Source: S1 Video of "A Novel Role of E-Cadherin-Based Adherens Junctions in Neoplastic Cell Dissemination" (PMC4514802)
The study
The authors seed transformed rat epithelial cells of the IAR series onto a confluent monolayer of non-transformed IAR-2 cells, film how the two kinds of cell behave together, and test what the adhesion protein E-cadherin does in this. IAR-2 is an immortalized line established from rat liver; it expresses E-cadherin but not N-cadherin, and the authors use it as their normal epithelium.

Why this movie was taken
It is part of the basic description of the IAR-2 line. It shows IAR-2 cells alone, in sparse culture on a flat substrate, with no transformed cells added and no treatment mentioned. It is a single greyscale panel of transmitted light with no fluorescent marker; it looks like DIC, which the paper uses elsewhere, but the mode is not stated for this movie. The printed clock is in minutes and runs from 0' to 300'; with 61 frames this suggests about 5 min per frame. No scale bar is visible and no scale is given.

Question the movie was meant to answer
How do IAR-2 cells in sparse culture behave over several hours, and what happens to the contacts between neighbouring cells?

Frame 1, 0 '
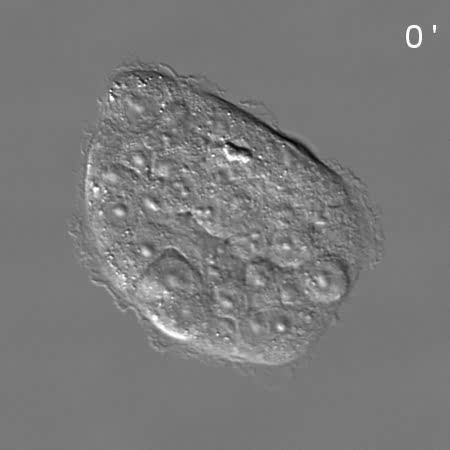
These IAR-2 cells have gathered into one compact epithelial island, with bare substrate on every side. In epithelia like this, E-cadherin binds its counterpart on the neighbouring cell, while catenins link it to cortical actin, so each junction can carry tension without coming apart. Cells at the rim have a second task: on their free side, Arp2/3-driven actin polymerization pushes out lamellipodia, while adhesion behind holds them to the group. The movie asks which wins over five hours, dispersal or cohesion, and whether contacts last, since this normal behaviour is the baseline for the transformed cells.

At the start, cohesion dominates. Several nuclei with prominent nucleoli lie close together, and no cell stands apart. Many boundaries are hard to trace, as expected where flat cells abut tightly, though overlap cannot be excluded. The island's body ends in a smooth, arched contour that runs past several cells, probably reflecting contractile actin bundles joined through junctions; actin is not labelled here. Beyond it, thin, ruffled lamellipodia fringe much of the rim, so the edge appears protrusive on several sides, with no single leading front. Near the centre, thicker cell bodies border a thin, smooth area, either flattened lamella or a small gap; later frames may decide.

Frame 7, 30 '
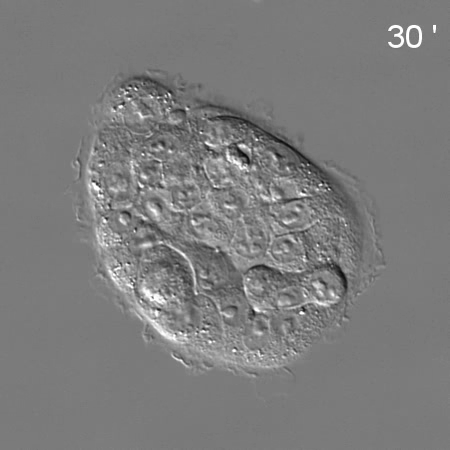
Cohesion holds: over half an hour the cells reshape and shift slightly against one another, yet none leaves the island and no contact visibly opens. Lamellipodia around the rim ruffle, extend and withdraw without carrying the edge outward, so protrusion here yields little net spreading, probably because retraction and the contractile rim offset it.

The long free edge, nearly straight at first, becomes more bowed from about 15', and a notch deepens where it meets the granular cell at the island's tip. That cell stays attached, so the rim is probably redistributing tension around a junction rather than breaking it.

Inside, polygonal borders gradually emerge between closely packed cells. A change of focus probably contributes, since nucleoli also look different, so this is not evidence of new junctions. The thin central area now shows nucleus-like detail, favouring a flattened cell over a gap. Beside it, the large domed cell and a cluster of rounded cells stand out more sharply, perhaps because they are thicker, but remain enclosed by neighbours.

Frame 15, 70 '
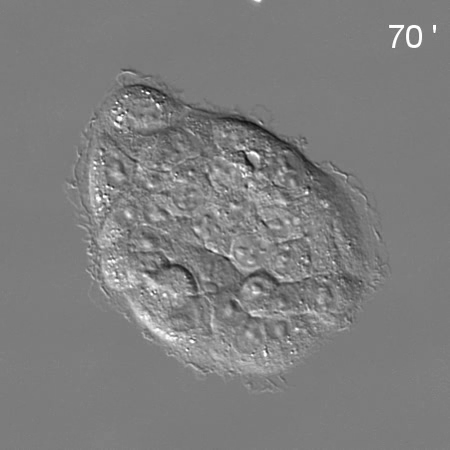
Contacts hold while cells within them change shape, showing that a cohesive island need not be a static one. The fastest change is in the large domed cell: between 35' and 45' its broad arched border gives way to a smaller, granular mound, and neighbouring cells and a nucleus become clearer beside it. At 45' a straight, sharp line briefly crosses the mound, as the border between two abutting cells would, but it is no longer visible by 50'. The dome may therefore cover more than one cell. It may have contracted, or a raised part of it may have flattened; transmitted light cannot separate these, and focus also shifts. I see no chromosomes, so the line alone does not show division. No gap opens, so neighbours probably accommodate the change through intact junctions. The rounded cell at the outer end of the nearby cluster loses its steep relief and appears flatter, still attached.

At the tip, the notch beside the granular cell has smoothed into a shallow concave edge continuous with the long margin. This favours tension being shared across that junction, perhaps through a joined actin bundle, rather than the cell pulling free. Lamellipodia keep ruffling around most of the rim, with little net advance.

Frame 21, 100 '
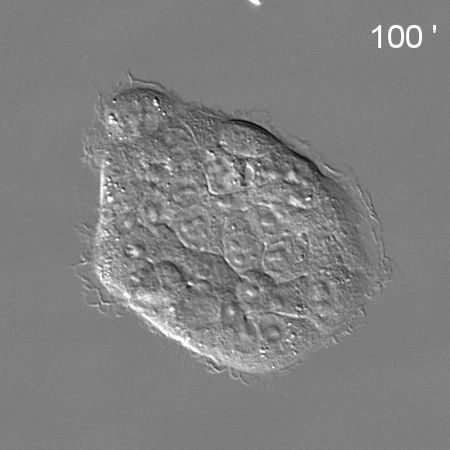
The rim is becoming uneven: one flank shifts from ruffling toward contraction while the island stays whole. Below the granular tip cell, lamellipodia still fringe the margin at 85', but by 95' to 100' much of that flank has drawn inward into a straight, steep edge, leaving a notch beside the tip cell. The adjoining margin also straightens, and spiky processes, probably retraction fibres at remaining adhesions, gather near the corner between them. Taut edges between anchored corners suggest actomyosin bundles pulling across several cells. The opposite flank keeps its broad lamella, yet the island does not clearly migrate that way.

Inside, the mound resolves from about 85' into two rounded profiles separated by a thin line, and its arched border softens by 100'. A similar line crossed the mound at 45', so these are probably two adjoining cells that were already there, partly hidden under one dome; I see no chromosomes or furrow, though a division within the dome cannot be excluded. Neighbours rearrange around them without a visible gap, so contacts withstand both rim retraction and internal reshaping.

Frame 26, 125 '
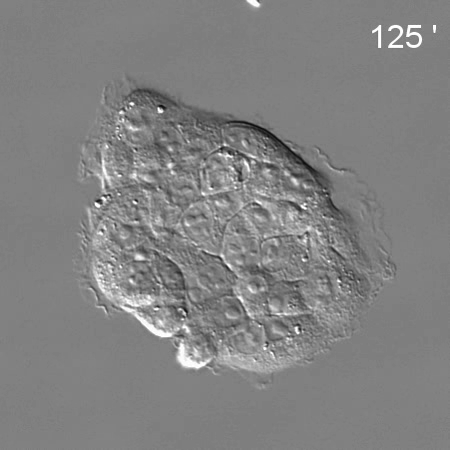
Tension now seems to be giving way locally at the contracted rim, while the island's interior stays sealed. The straight margin beyond the taut corner bulges into a steep lobe from about 110' to 120'. Then, within a single 5-minute step, a small, rounded granular body stands out at the rim beside it, with a sharp cleft between them. It may be a cell rounding up as its substrate adhesions release, or a large bleb pushed out where the contractile cortex failed. No nucleus, chromosomes or fragmentation shows, so I would not call it mitosis or death. It stays attached on its inner side.

The flank below the tip cell partly relaxes: its straight edge breaks up, and thin lamella spreads beyond its remnant, so that contraction was reversible. Inside, an arched border sharpens around the paired rounded profiles by 120', while polygonal borders become easier to trace, perhaps partly through focus. No gap opens among these cells, so their contacts probably accommodate the strain.

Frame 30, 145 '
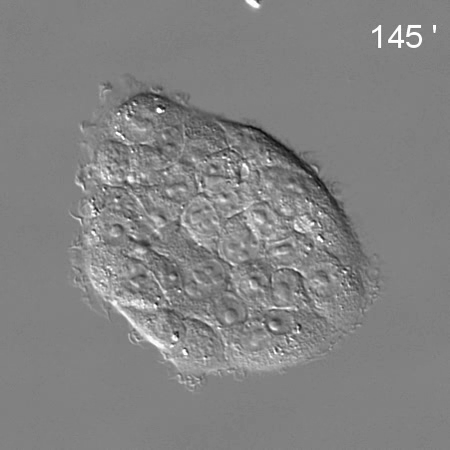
The strained rim repairs itself without losing a cell, while contraction takes over the opposite flank. Within 5 minutes of standing out, the rounded granular body flattens; by 135' it has spread into a thin, ruffled edge and the cleft beside it has closed. At 145' it lies flush with the margin, behind a newly distinct curved border. Such fast respreading argues against death or mitosis and fits a brief cortical contraction or large bleb, with contact to the group retained. The neighbouring steep lobe also relaxes into a straighter margin.

Across the island, the broad lamella persists until about 135', then withdraws mostly by 140', leaving short spiky processes, probably retraction fibres. The taut arched margin now runs smoothly along that flank, as if a contractile bundle shared through junctions had extended from cell to cell. Ruffling continues on the flank below the tip cell. Inside, borders change curvature and clarity, partly with focus, but no gap opens.

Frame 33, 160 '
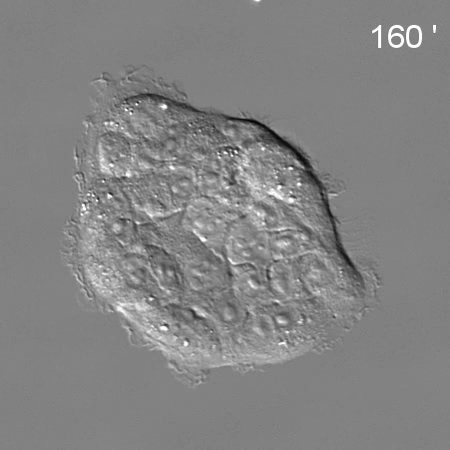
Contraction on the flank that lost its lamella now pulls that edge inward, while protrusion recovers elsewhere on the rim. Over 15 minutes its outward arch straightens step by step, then turns concave beside the far corner, where ruffling cytoplasm remains. Fine processes extend outward from the withdrawing edge, consistent with retraction fibres still stuck to the substrate. An inward-curved edge between held points fits actomyosin tension spanning several cells, with the corner resisting through stronger adhesion. Just behind it, the granular cytoplasm gains relief, probably because the cells are compressed and thicken.

The island does not simply shrink: the tip cell extends a broader, ruffled lamella, and the formerly taut margin diagonally across the island softens behind new thin ruffles. Tension and protrusion therefore seem to be regulated locally and to alternate.

Inside, borders next to the smooth central cell become straighter and more angular, perhaps under load, although focus shifts too. Neighbouring nuclei keep their order and no gap opens, so contacts withstand this larger retraction.

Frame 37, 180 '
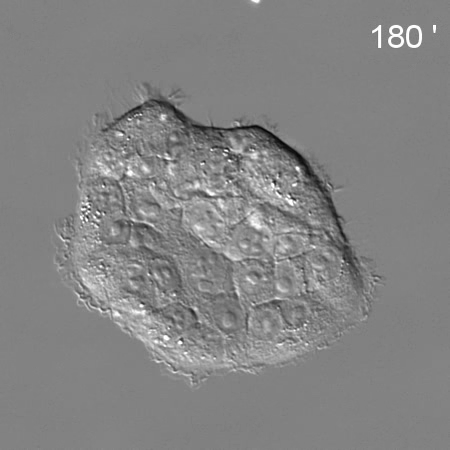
Contraction now spreads to the tip, and the rim folds instead of tearing. The tip cell's broad lamella narrows until 170', then collapses within about 5 minutes, leaving radiating spiky processes, probably retraction fibres. By 180' the edge is peaked, with a straight, steep side toward the ruffling flank and a deeper concavity toward the long arched margin. Such an angular contour fits actomyosin bundles pulling between a few firm anchors, with the peak as one of them.

Elsewhere tension eases: the inward curve beside the far corner straightens, and the opposite margin loses its smooth, taut outline behind thin ruffles. This supports local alternation between contraction and protrusion rather than general shrinkage.

Inside, cells behind the tip are displaced toward the centre, and the smooth central area narrows beside them. Borders there become straighter and meet at sharp vertices, probably under load, though focus contributes. No gap opens, so contacts appear to transmit the pull while neighbours yield.

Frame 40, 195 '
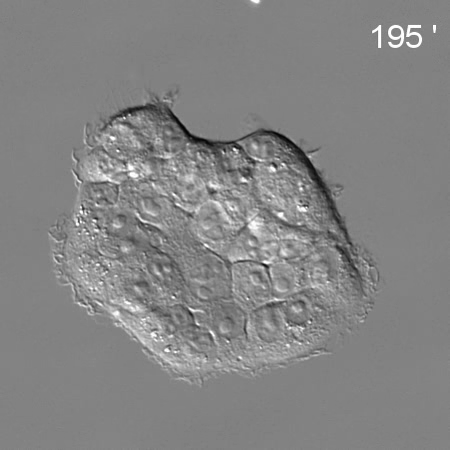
The fold beside the tip deepens into a smooth bay, so contraction is still pulling the rim inward between two held shoulders. The bay's floor recedes steadily from 180' to 195', by about a twentieth of the island's width, while the peak, still tethered by spiky processes, and the opposite shoulder move much less. This is the shape expected of an actomyosin bundle shortening between anchors, probably shared by several cells. At the far shoulder, a curved border emerges around a small rim cell with its own nucleus, clearest at 190', and its neighbours stay pressed against it.

Inside, the tip-side end of the long arched border next to the smooth central cell gathers into a star-like pucker by 185', then fades to a small spot. This may be a brief apical contraction drawing neighbouring surfaces together, though focus could contribute. Farther along the same group, a separate steep, raised spot has stood out between cells since about 175' and persists, so it is a longer-lived bulge or squeezed cell rather than part of the pucker.

Below the tip, the straight edge rounds and scalloped ruffles form farther down the flank, so protrusion resumes there while the bay contracts. No gap opens: the contacts bend and shift with the load.

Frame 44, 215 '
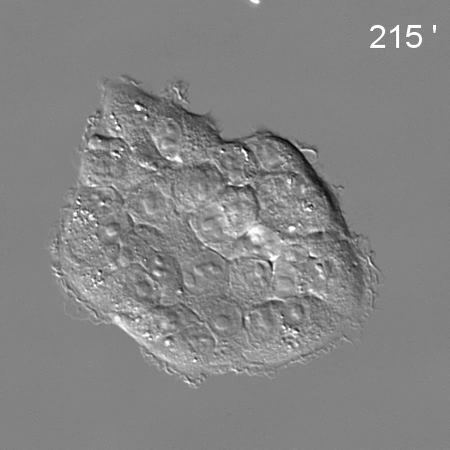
The tip reverses from contraction to spreading, which shows that the fold was elastic and reversible. Its cells first bunch up further: by 205' the tip's outer edge is crumpled into small, bleb-like folds, as expected when cortex contracts faster than the surface can be taken in. By 210' that edge is smooth and arched, and a steep lobe with spiky processes pushes into the bay. Within the next 5 minutes the tip extends into a broad, thin lamella, and most of the bay fills, leaving a shallow notch beside the far shoulder. Such speed probably reflects local loss of actomyosin tension, with folded surface unfurling as actin polymerization resumes.

Cells behind the tip flatten with it, so nuclei and curved borders become easier to trace, though focus may help. The long margin beyond the shoulder stays steep, so relaxation is local. No cell detaches and no gap opens: contacts survive rapid unloading as well as pulling.

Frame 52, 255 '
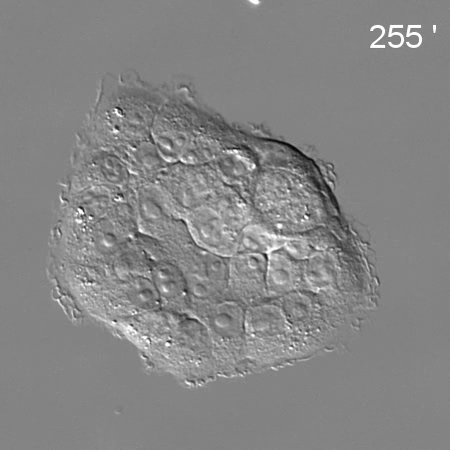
Relaxation spreads from the tip into the group, and its cells flatten together rather than disperse. The remaining notch fills by about 230' to 235', joining the tip and far shoulder in one continuous margin. The tip then spreads more slowly as thin lamella along its ruffled flank, several nuclei come clearly into view behind it, and the island's area grows by roughly 3% over these 40 minutes. Protrusion has begun to outrun retraction. The long arched margin keeps a shorter steep stretch with small ruffles outside it, so some contractile tension probably persists there.

Near the centre, on the long-margin side of the smooth cell, two rounded profiles lose their separate outlines from about 245' and form a broader granular area with a scalloped border. This probably reflects flattening or overlap; fading of an outline does not show fusion. The earlier pair on the opposite side of the smooth cell keeps its dividing line. Beside the granular area, the raised spot that had persisted since about 175' opens into a wedge-shaped cell with a nucleus-like oval by 255'. It was probably a squeezed cell that now widens, though focus helps. Borders radiating from it lengthen or straighten without parting, so contacts appear to remodel while neighbours stay joined.

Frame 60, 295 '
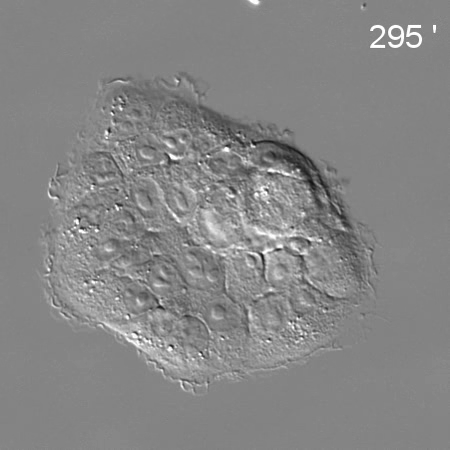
Cohesion still prevails near the end: the island gains only about 3% in area after 255', most clearly on the flank below the tip, while contraction returns to its centre. The broad granular area changes slowly until 290', and neighbouring nuclei become clearer along its tip-facing side. Then, within one 5-minute step, its long scalloped border disappears and a smaller, smooth, steep dome stands in its place, probably because a cell contracts or rounds up on top of its neighbours; focus alone would not redraw the border. The wedge-shaped cell that had opened beside it narrows again into a raised ridge, so its earlier widening was temporary.

A nucleus becomes distinct between the granular domed cell and the arched margin by 290', and that margin stays steep, consistent with lasting tension. Elsewhere thin lamellipodia ruffle, their small advances adding up to slow spreading, and spiky processes remain at the far corner.

No gap opens and no cell leaves. In this island, normal IAR-2 contacts remodel continually without releasing neighbours, although E-cadherin's role is not tested here.

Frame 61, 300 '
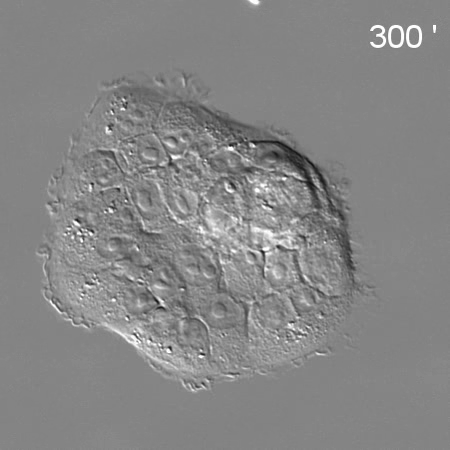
Contraction spreads along the rim as the movie ends, and the group yields without opening. Within 5 minutes, the cell beyond the long arched margin withdraws most of its lamella toward the far corner. Its edge becomes steep and continuous with that margin, while fine processes, probably retraction fibres, remain outside. This fits tension extending from cell to cell, probably through actomyosin bundles coupled at junctions.

In the centre, the smooth dome that rose by 295' already loses its steep relief and turns granular, so that contraction or rounding was brief. The raised ridge beside it loses its distinct oval outline as nearby borders break into irregular folds. Toward the tip, polygonal borders sharpen around several nuclei, partly perhaps through focus.

No cell leaves and no gap opens. Over five hours, these IAR-2 cells alternate local protrusion and contraction yet remain one island: their contacts are deformable but persistent. E-cadherin probably contributes, but this movie does not test it.

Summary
IAR-2 cells behave as a mechanically joined group: rim cells protrude and contract locally while contacts hold neighbours together. At 0' a compact island is fringed by ruffling lamellipodia. By 95–100' the flank below the tip draws in straight and taut; a granular body bulges from the rim at 125' and respreads by 135'. The opposite lamella withdraws by 140', and its edge is concave at 160'. The tip collapses by 175–180', a bay deepens beside it to 195', then the tip respreads by 215' and the bay fills by 235'. Central cells dome and flatten, most abruptly at 295–300', as another rim cell withdraws. Straight or inward-curved edges between anchors, with fine processes left outside, fit actomyosin tension shared across junctions; none of these molecules is labelled. In earlier work IAR-2 cells had a marginal actin bundle and a continuous E-cadherin belt, and the belt formed even when ROCK or myosin II inhibitors removed the bundle (PMC2779654), so tension may load these contacts without being needed to keep them. Protrusion and retraction balance for about 200', with area steady within a few per cent; then spreading wins, and the island ends about 12% larger without scattering.

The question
The sparse IAR-2 cells stay in one island for five hours. Rim cells alternate protrusion and contraction, and interior borders bend, shorten and shift, but no cell leaves and no lasting gap appears. The frames at 0', 100', 160', 215' and 300' show this cohesion; 160–215' is the strongest test, when the rim is pulled in and then released. This agrees with an earlier study in which contacts in IAR-2 islands were stable and came apart only at mitosis (PMC2779654). The movie answers clearly for group cohesion, but only partly for individual contacts: many borders cannot be followed, focus varies, and small openings or neighbour exchanges could be missed. It shows one island, no contact forming between separate cells, and no test of E-cadherin.

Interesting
1. The rim alternates between taut and ruffling states, locally and reversibly. This could reflect RhoA–myosin contraction alternating with Rac-driven protrusion. The alternation is clear, its cause a guess. RhoA and Rac biosensors, myosin imaging, laser cuts and ROCK inhibition would test it.

2. From 100' to 300' the island's outline shifts by about 8% of its width toward the flank below the tip, but the interior cells, followed together, hardly move along that direction (under 1%). Debris at the field's edge keeps its place along that direction too; the field drifts slowly, and steps once between 155' and 160', only across it. The shift therefore comes mainly from uneven spreading and retraction at the rim, not from the group crawling. I am fairly sure of this for the group as a whole, less so for single cells. Tracked nuclei in many islands would test it.

3. Central cells dome and flatten within minutes without visible division. This could be apical contraction, crowding or overlap. One dome shows a straight line across it at 45' and again from 85', so it probably hid two cells; division beneath it cannot be excluded. I am fairly sure shapes change, unsure how. Confocal stacks with nuclear, membrane, myosin and ZO-1 markers would separate these.

